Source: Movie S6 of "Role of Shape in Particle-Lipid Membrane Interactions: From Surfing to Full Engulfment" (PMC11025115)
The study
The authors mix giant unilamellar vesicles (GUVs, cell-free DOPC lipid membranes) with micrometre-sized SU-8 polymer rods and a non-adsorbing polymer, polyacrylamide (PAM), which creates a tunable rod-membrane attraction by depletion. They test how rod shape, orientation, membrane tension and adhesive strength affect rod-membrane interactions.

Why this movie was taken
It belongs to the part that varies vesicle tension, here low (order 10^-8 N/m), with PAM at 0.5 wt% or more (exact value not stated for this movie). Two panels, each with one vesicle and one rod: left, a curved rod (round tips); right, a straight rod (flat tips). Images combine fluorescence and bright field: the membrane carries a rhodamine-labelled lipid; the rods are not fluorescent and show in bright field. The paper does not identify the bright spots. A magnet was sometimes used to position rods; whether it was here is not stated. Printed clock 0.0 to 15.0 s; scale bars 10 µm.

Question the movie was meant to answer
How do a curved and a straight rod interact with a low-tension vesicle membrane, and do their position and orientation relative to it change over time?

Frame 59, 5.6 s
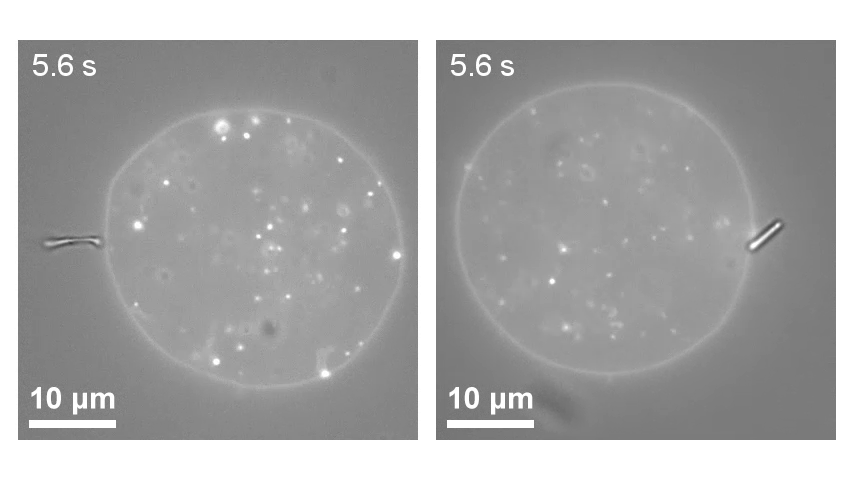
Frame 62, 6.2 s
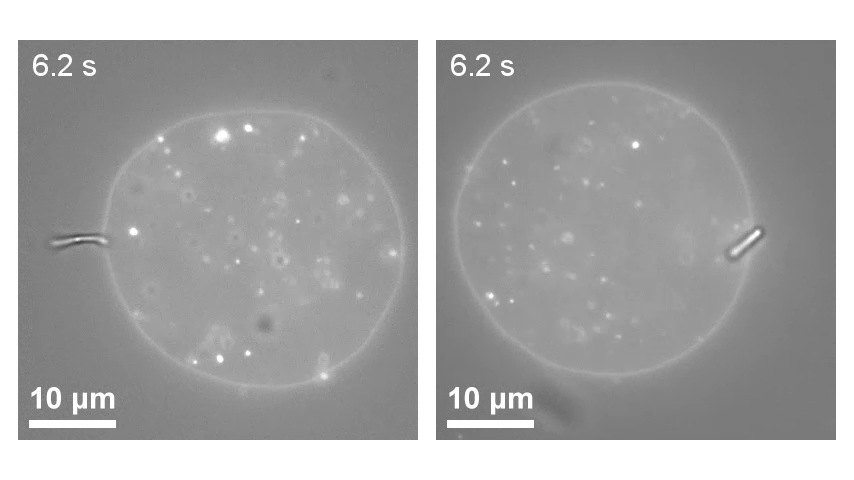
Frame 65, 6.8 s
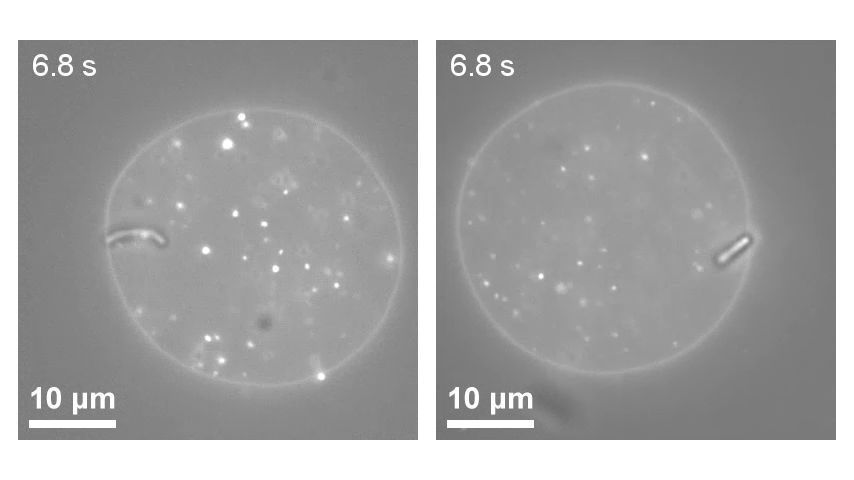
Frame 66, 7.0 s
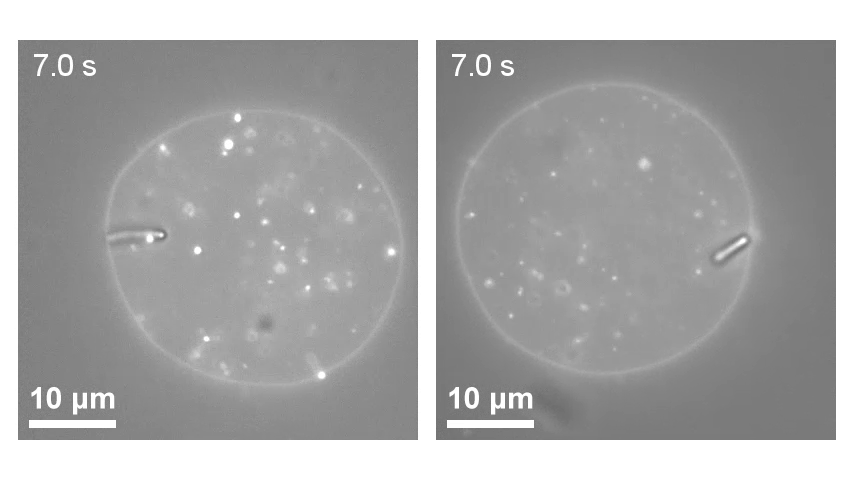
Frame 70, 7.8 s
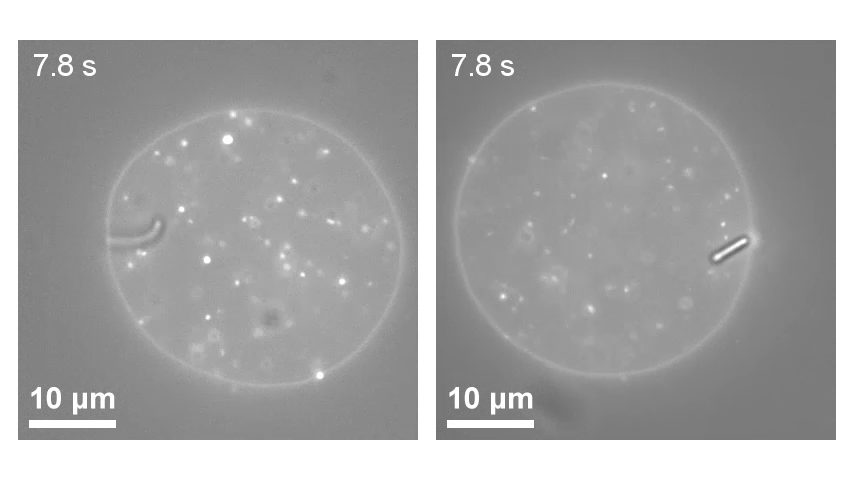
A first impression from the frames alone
Entry speed may give a direct readout of the net wrapping force. Frames: after about 6 s with little approach, the curved rod enters almost completely within about 0.4 s (roughly 3 µm per 0.2 s step), then stops with its outer tip at the wall. The straight rod enters more slowly, mostly between 6.0 and 7.2 s. Established: at low Reynolds number, speed times drag equals driving force. Inference: two similar large steps and an abrupt stop resemble a zipper with nearly constant gain per length that runs out of bare rod. With water-like drag this is only a sub-piconewton to piconewton force, so a magnet could also supply it. The slower straight rod could reflect its flat tip, shallower path, weaker adhesion or higher drag.

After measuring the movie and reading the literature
Rods snap into floppy vesicles in under half a second
One curved plastic rod really does shoot into a floppy vesicle at about 16 micrometres per second and stop with its back end at the wall, but only two time steps capture the move and the two other rods whose entry could be timed moved differently, so its speed cannot be read as the wrapping force.

The stronger claim, that entry speed reads the wrapping force, is not supported: its decisive tests cannot be run here, and both available cross-checks went against it. The event beneath it is real and already in the source paper.

A rod meeting a floppy vesicle can be swallowed end-first because depletion adhesion outweighs membrane bending. The curved rod waits outside, rolls edge-on from about 4.3 s and creeps half a micrometre. Its front tip meets the wall at 6.2 s, it advances about 3.4 and 3.0 µm in successive 0.2-s frames, and it stops with its back tip on the membrane. That is about 16 µm/s, ten times above reading error, in one rod. The straight rod peaks at 6.5 µm/s with a slow tail.

Seen: motion and stop. Inferred: cause. Wrapping is the likeliest driver. The outer tip ends at the wall in 3 of 4 entries examined. The SI says the magnet was removed upon contact, and the text says engulfment does not depend on it. However, entry begins at first contact in only 1 of 4 events; the straight rod lingers about 0.8 s, and S4 and S5 rods for seconds. A mid-rod spot resembles an embedded magnetic particle, and the removal time is not marked, so residual pull remains possible.

From the paper's formula and parameters I estimate a net pull of 0.3-0.9 pN at 0.5 wt% PAM, against about 0.26 pN of water drag on the curved rod. The orders agree, but PAM, viscosity and membrane losses are unknown.

Two intervals with unknown start and stop cannot show constant speed. Bulk drag alone predicts a slightly faster straight rod; it is 2.5 times slower, though vesicles may differ. In Movie S4 a tip-first rod moves at about 7, 10, 5 and 1.4 µm/s, slowing gradually (probably at higher tension). So two similar steps then an abrupt stop occurs in 1 of 3 resolvable entries. S5 is too coarse.

Figure 2c,d shows both events as 'instantly engulfed', and Figure 2e,f plots distance at about one-second spacing. I found no speed or force analysis. Low-tension, depletion-driven wrapping of spheres was known. From memory only, Spanke and colleagues measured wrapping speed and force on spheres and blamed contact-line loss; I could not retrieve it.

What is left is one speed estimate and an experiment worth doing: at least 100 frames/s, no magnet, measured viscosities, many rods across PAM and length.

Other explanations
1. Constant-force zipper with bulk drag, speed reads force directly: about 7%. For: two similar steps, stop at rod end, right order of force (1 rod). Against: only two intervals; straight rod 3-fold off; S4 left slows gradually (leading tip about 7, 10, 5, 1.4 µm/s), so 1 of 3 resolvable events fits. Membrane, neck and contact-line losses unmeasured.

2. Magnet supplies a substantial share: about 13%. For: magnet used in this movie; persistent mid-rod dark/bright spot in the curved rod resembling the embedded particles described in the SI; creep and roll before contact. Against: stop at the membrane; authors state removal on contact and no dependence on magnet.

3. Straight rod slower because of flat tip, oblique entry, tilt in depth, or different PAM/vesicle: open, one rod each. This also means that the 3-fold disagreement is evidence against the simple readout, not proof.

4. Roll or focus artefact: rejected for the main jump, since both tips move 6-7 µm inward together; may alter individual step sizes.

5. Repeated frames: none.

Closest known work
Nearest opened: PMC11025115 (source). Same two events, energy balance W > E_be/A + tension, and distance-time plots. Left as new: only the two-interval speed value (about 16 µm/s, n = 1) and an untested proposal.

PMC12636076 (opened by keyword): depletion-driven engulfment of vesicles by vesicles, state diagram; no wrapping-speed or dissipation passage found.

PMC9101053 (opened by keyword): Janus particles; states that Spanke et al. 2020 saw sphere engulfment only below 1e-8 N/m with depletion attraction. Same low-tension rule, different shape, no passive wrapping speed found.

PMC9813155 (not opened; abstract only): trapped particles pushed into GUVs, forces and energy profiles measured at 1 MHz; spheres, forced.

PMC10214445 (not opened; abstract only): dumbbell wrapping with ligands.

Memory lead, not retrieved: Spanke et al. 2022 on dynamics of spontaneous microparticle wrapping, which I recall measuring velocity and force and blaming contact-line loss. If right, the idea is anticipated and bulk drag is the wrong converter. The title search did not return it.

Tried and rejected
Threshold tracking of the straight rod was contaminated by halo and membrane, so a rod-template fit was used. The tracker lost the curved rod's front at frame 64, so enlargements were read by hand. The last script crashed in the wall fit at frame 69, after printing the dark-spot profiles and wall positions for frames 50-68; force and step arithmetic was then done by hand. S5 gives no speed (printed 1-s steps). S7's expulsion lies in one or two 50-ms frames with a double image and cannot test a force-speed law. My first draft said onset coincides with contact; recounting gave 1 of 4 events, so that is narrowed.

